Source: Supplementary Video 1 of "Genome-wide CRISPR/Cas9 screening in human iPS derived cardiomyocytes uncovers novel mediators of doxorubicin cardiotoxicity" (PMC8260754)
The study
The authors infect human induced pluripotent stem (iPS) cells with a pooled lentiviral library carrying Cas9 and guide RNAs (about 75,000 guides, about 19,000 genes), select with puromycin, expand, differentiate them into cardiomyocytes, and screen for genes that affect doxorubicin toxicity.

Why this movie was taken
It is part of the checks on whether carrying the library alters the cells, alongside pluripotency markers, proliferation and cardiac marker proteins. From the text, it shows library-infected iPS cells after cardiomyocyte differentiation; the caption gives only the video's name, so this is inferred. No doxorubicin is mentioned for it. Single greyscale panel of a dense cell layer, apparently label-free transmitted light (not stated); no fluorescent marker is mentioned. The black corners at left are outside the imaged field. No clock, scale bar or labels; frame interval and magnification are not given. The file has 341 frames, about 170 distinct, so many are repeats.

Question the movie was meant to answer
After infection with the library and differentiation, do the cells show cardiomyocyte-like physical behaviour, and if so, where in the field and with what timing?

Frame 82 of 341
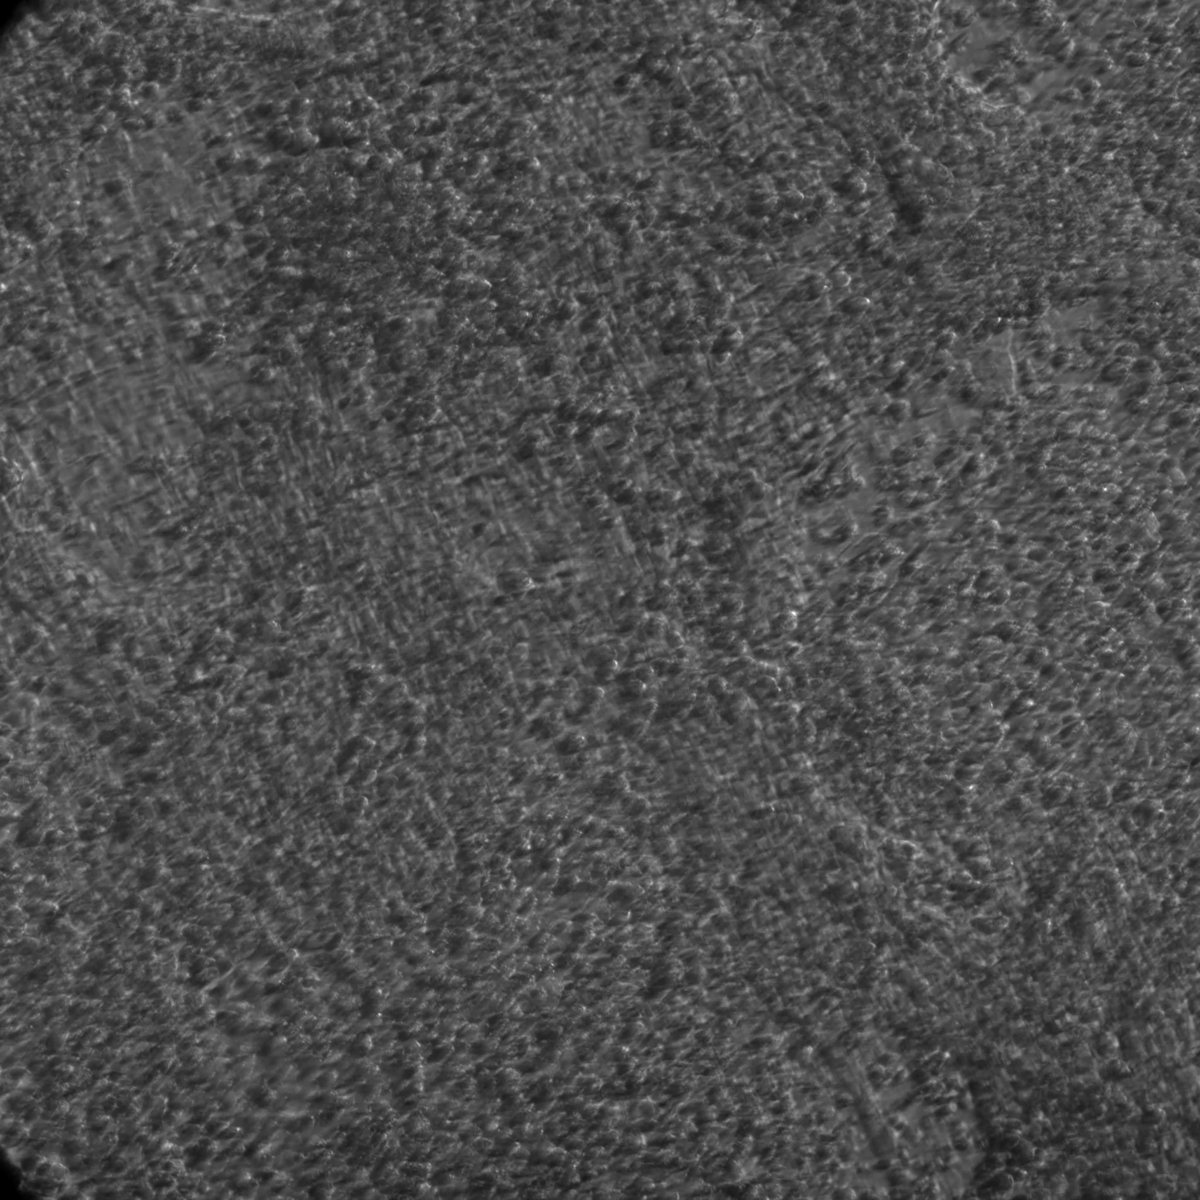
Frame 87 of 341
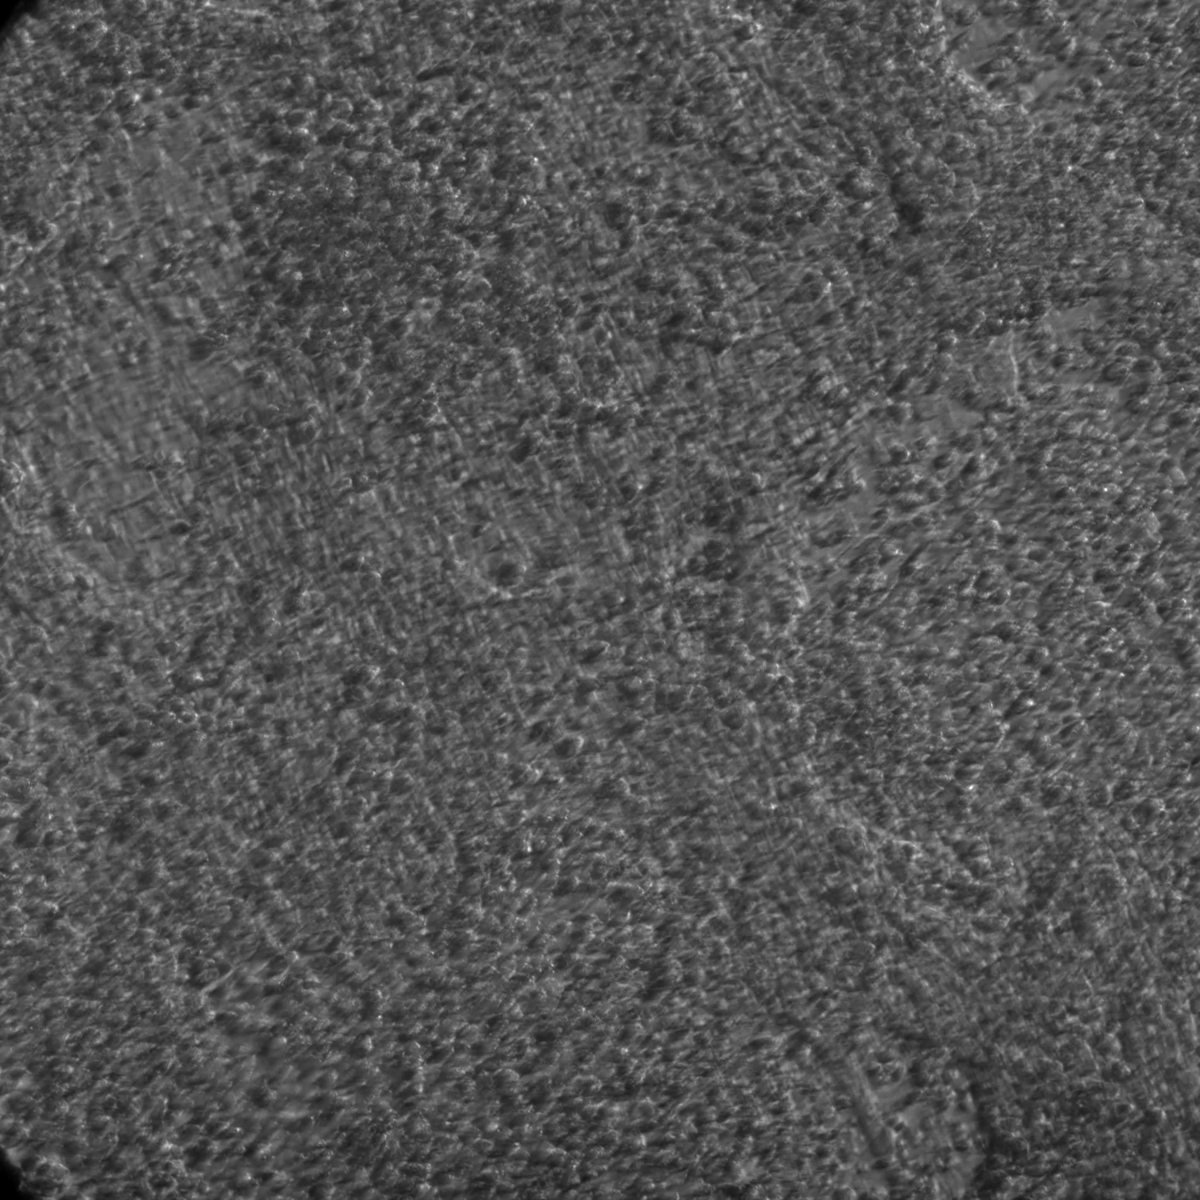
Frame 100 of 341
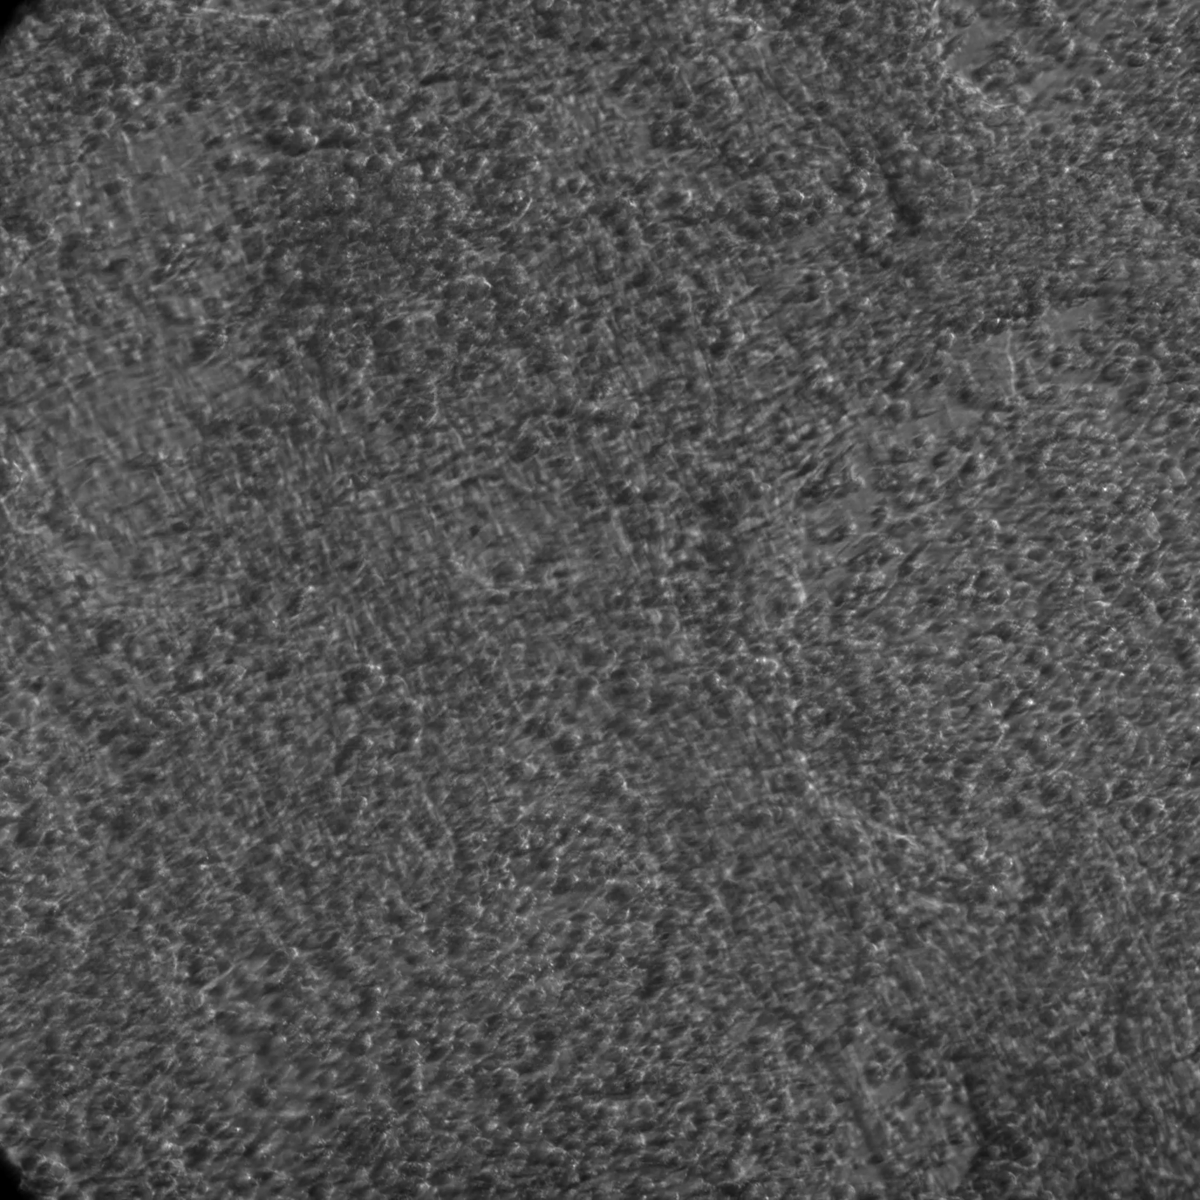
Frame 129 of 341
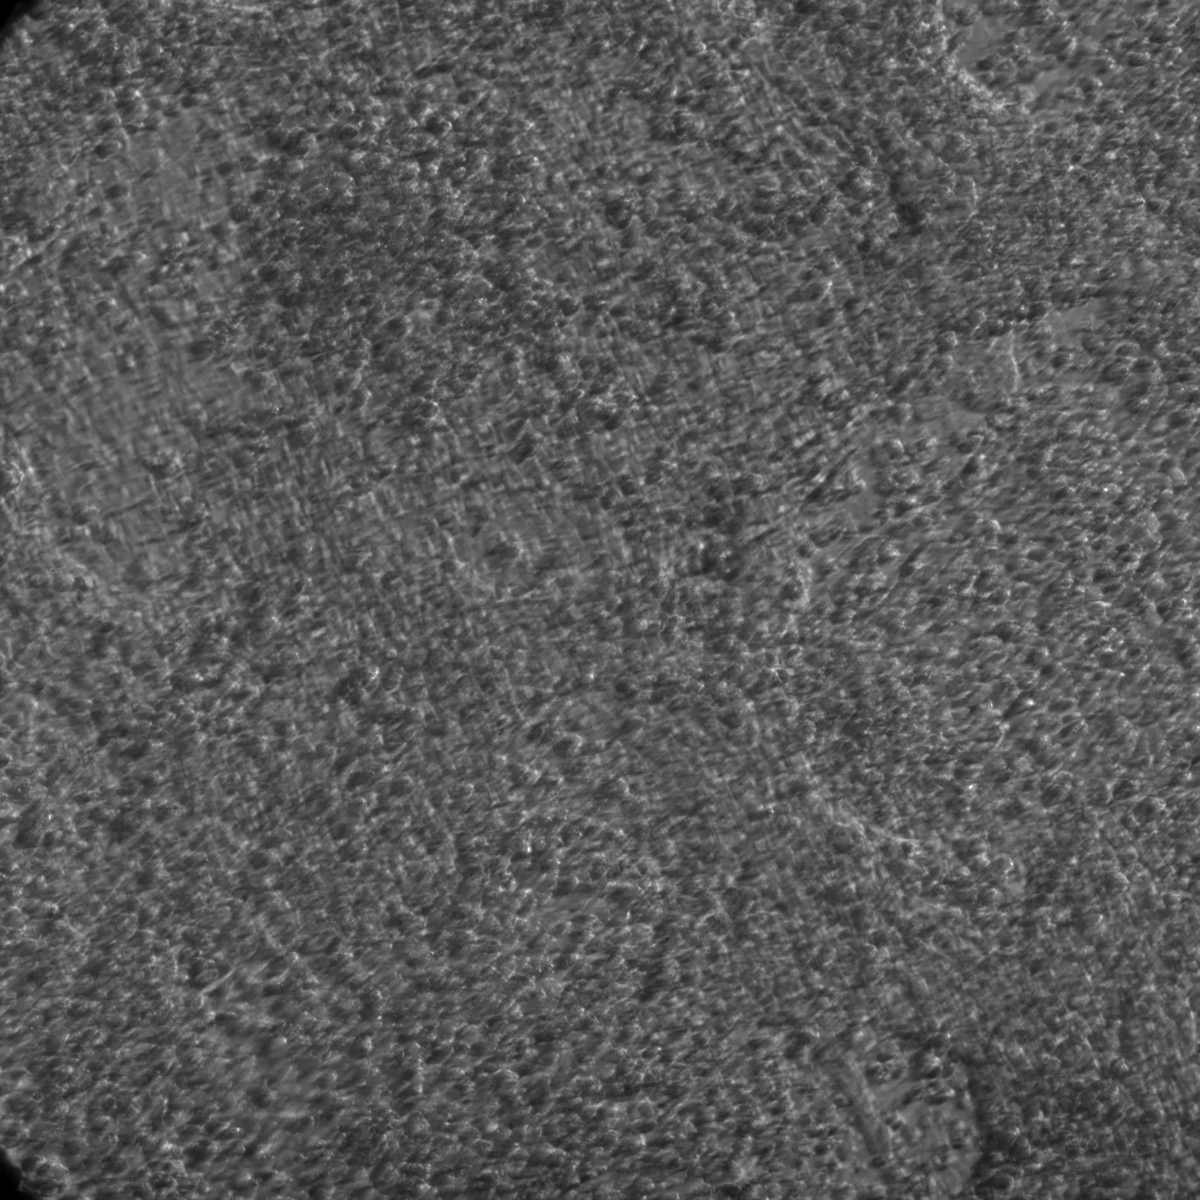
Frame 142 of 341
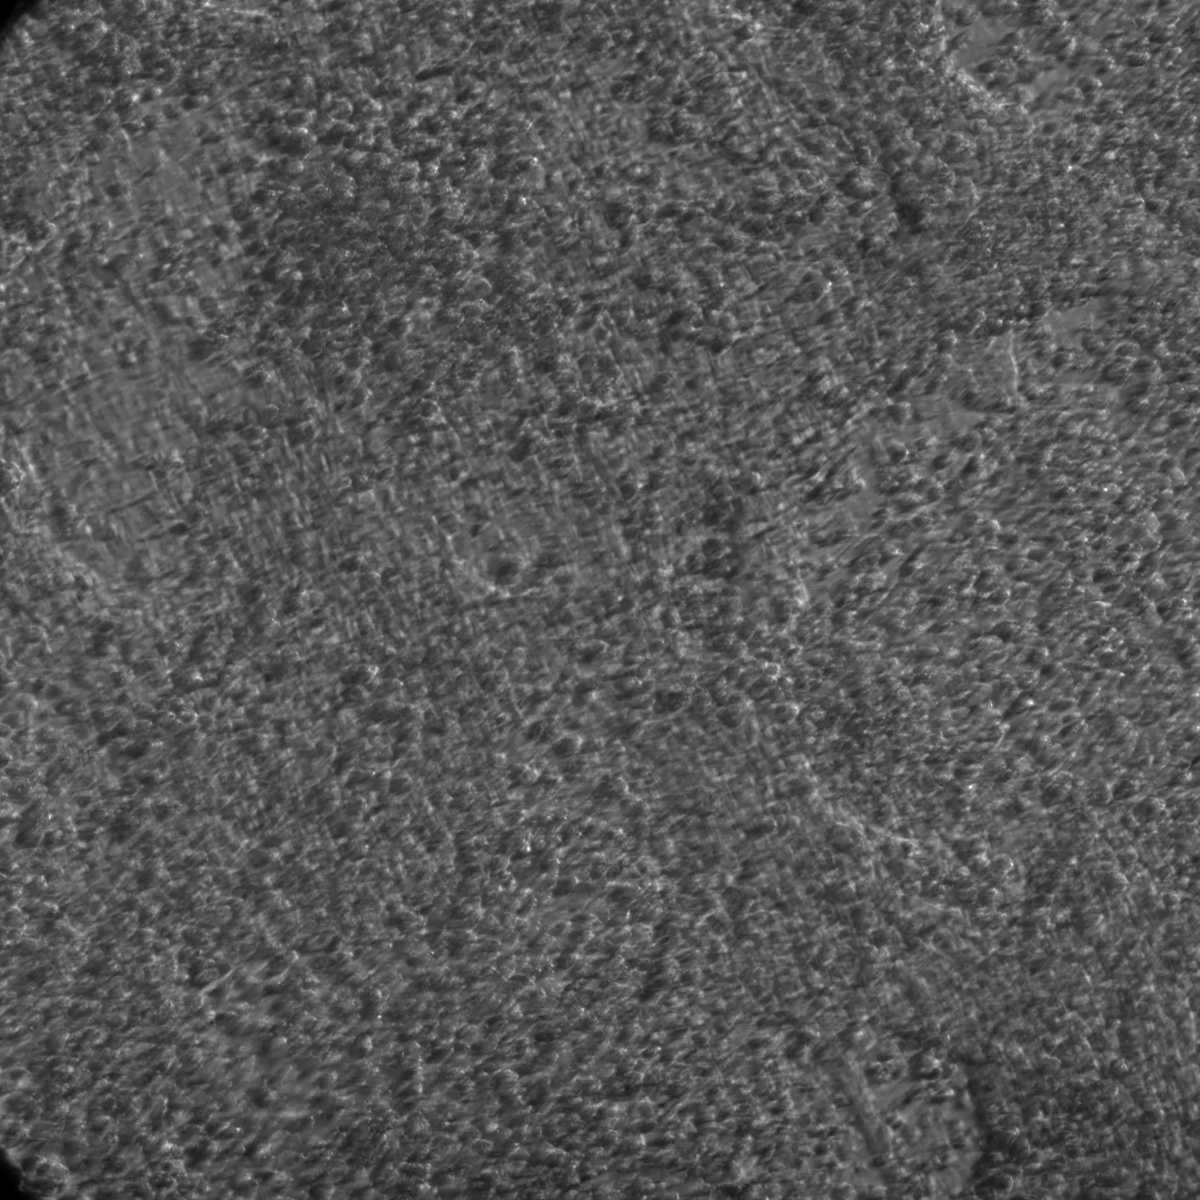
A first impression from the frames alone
Both takeovers by the centre end alike: two centre-led beats, a long pause, then recapture by the lower right, although they start differently. Seen: the centre leads near 76 and 97, pauses for 35 file frames, and the lower right leads at 130. It leads again near 248 and 271, pauses for 32, and the lower right leads at 301. The starts differ. Near 70 the lower-right patch fires on time and the centre fails to follow on time. Near 250 the lower-right patch is late and the centre goes first. Inference: a conduction fault and a late pacemaker converge on the same aftermath, as if the centre can sustain only about two beats before being suppressed, or as if impulses from the centre reset the lower-right pacer. Known: a mistimed impulse can reset a pacemaker. Against a complete account: the third long gap, before 336, follows a beat led by the lower right. There are only two episodes.

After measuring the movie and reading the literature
Two competing heartbeat starters share one pausing sheet
In a sheet of stem-cell-derived heart muscle, the lower right starts 9 of 14 beats; twice the rest of the sheet led two beats in a row and then paused until the lower right resumed, but with only two episodes, and an equally long pause without one, this is not shown to be a rule.

Untested first: with one movie, two episodes, unknown frame timing and no control, neither a rule about run length nor a cause can be established, and nothing can be attributed to the library.

What is seen. A lower-right patch and a large central/upper-left sheet contract in turn, joined by a strip. The strip is dragged toward whichever side shortens first, so it shows the leader without fitting. The lower right leads 9 of 14 beats, the centre 4 (near frames 78, 100, 250, 271), and one is a tie. The first reader's two pairs are real. Both are followed by long central gaps, 33.7 and 31.6 file frames against 20.3-26.0 for ten others, and by a lower-right beat. The third long gap, 33.0, follows an ordinary lower-right beat. These gaps survive a change of time base. The starts differ as described: near 66 the lower right is on time and the centre follows 10.8 frames later or not at all; near 250 the lower right is late.

Where the takeovers start is only partly known. At frame 95 a small patch at the lower-left edge moves while centre and lower right are at rest, in raw pixels and by two flow methods. That is 1 of 4 centre-led beats. At frame 74 it also precedes the centre, but the lower right is active. Before 250 and 271 no precursor was sampled. Against its being a special source, the patch precedes the centre in 12 of 14 fitted beats, and its lead overlaps between the two kinds of beat once its outline is widened.

The rule "two beats, then suppression" is weak. In the second episode lower-left timing drifts over about seven beats, with a tie at 224, so the count depends on the cut. The gap is compound: lower-right interval 28-30 against a median of 22.8, 3-4 frames from reversed conduction, and a missed turn at lower left. Resetting of the lower right fits the second episode; in the first, an unreset clock would predict 130.7 against 129.0, though the lower right does twitch in between. No resetting explains the third gap, where both regions are late without a takeover.

The best account, about 0.55, is competing sources with occasional pauses of the whole sheet; block with echo, and a common unseen modulation, remain open. Alternating sites and pauses are reported in rat monolayers (PMC4452796), resetting in human spheroids (PMC12900431), and two switching pacemaker regions in native heart (PMC7770336). The paper reports only rhythmic contraction, and none of its four figures plots it. Fast voltage mapping of a wider field, with pacing at lower left for one to three beats, would decide.

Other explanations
1. The reader's rule that the centre sustains only about two beats: about 0.05. For: 2 of 2 runs are two long and followed by a long gap. Against: LL-minus-LR timing in beats 6-12 drifts +2.7, 0.0, -0.9, +0.4, -1.7, -3.6, -4.5 before jumping to +2.8 (with recorded frame times, a check, about +2.4, +0.3, -1.0, 0, -0.9, -3.9, -4.9), and beat 224 is a tie, so the count depends on the cut; the third gap has no run. Random placement of 3 long gaps among 13 puts one after both runs with probability 0.04, but the pattern was chosen after looking. n = 2.

2. Resetting of LR by centre impulses, as a component: about 0.5. For: in 4 of 4 centre-led beats LR also twitches, and after the 2 of 2 runs it next fires 28-30 frames later. Against as the whole cause: LL is late too; third gap. Needs pacing.

3. Conduction delay, block and echo in episode 1: about 0.3. For: LR-to-UL lag 3.3, 2.2, 6.3, then 10.8 or block; LR fires again 12.5 later. Against: at frame 95 LL moves with LR at rest. One episode.

4. Common slow modulation or unseen driver causing all three pauses: about 0.3. For: LR and LL both late in 3 of 3. Against: nothing in the field shows it.

5. Frame artefact: about 0.05 for order. Swapping 70 and 74 would make LR contract for five samples, unlike any other beat, and would not explain frame 95. Uneven original timing could still change gap lengths.

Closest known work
PMC4452796 (opened at passages), nearest: neonatal rat monolayers in which 1-3 initiation sites take turns over 30 s, with pauses and interval variability counted. Same: switching sites and pauses in a spontaneous sheet. Differs: rat, calcium mapping; the passages read give no run length or interval after a switch. Left as new: only a human library-infected example with two centre-led pairs each followed by a long gap.
PMC12900431 (opened at passages): human iPS-cardiomyocyte spheroids, phase response to imposed stimuli, parasystole model with conduction delay. Same: resetting. Differs: imposed stimuli, spheroids.
PMC7770336 (opened at passages): two distinct leading pacemaker regions in rat and human sinoatrial tissue, switching with heart rate and drugs. Same: two sites, discrete switching. Differs: native tissue, drug-driven.
PMC8178324 (abstract opening only): clusters synchronise to intervals longer than most single cells.
PMC4332283 (abstract opening only): overdrive suppression after rapid pacing in guinea pig ventricle.

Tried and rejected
Tile decorrelation could not separate active contraction from passive stretch, so flow and local convergence were used. Whole-patch LR displacement was rejected for timing because UL pulls on it. Frame swapping at 70/74 rejected on twitch duration. An unreset LR clock: 66.2 plus three cycles of 21.5 gives 130.7, close to the observed 129.0, which speaks against resetting in episode 1; but LR twitches at 78.7 and 99.3, and from 223.3 the same sum (22.8 per cycle) gives 291.7, not 300.6. A per-block onset map was noisy. Lower-left priority as a marker of takeover was weakened by the check in a check: early LL occurs in most beats. Raw-tile counts at 27, 74 and 177 are not specific, because 46-78% of tiles elsewhere also change there; only frame 95 is clean.

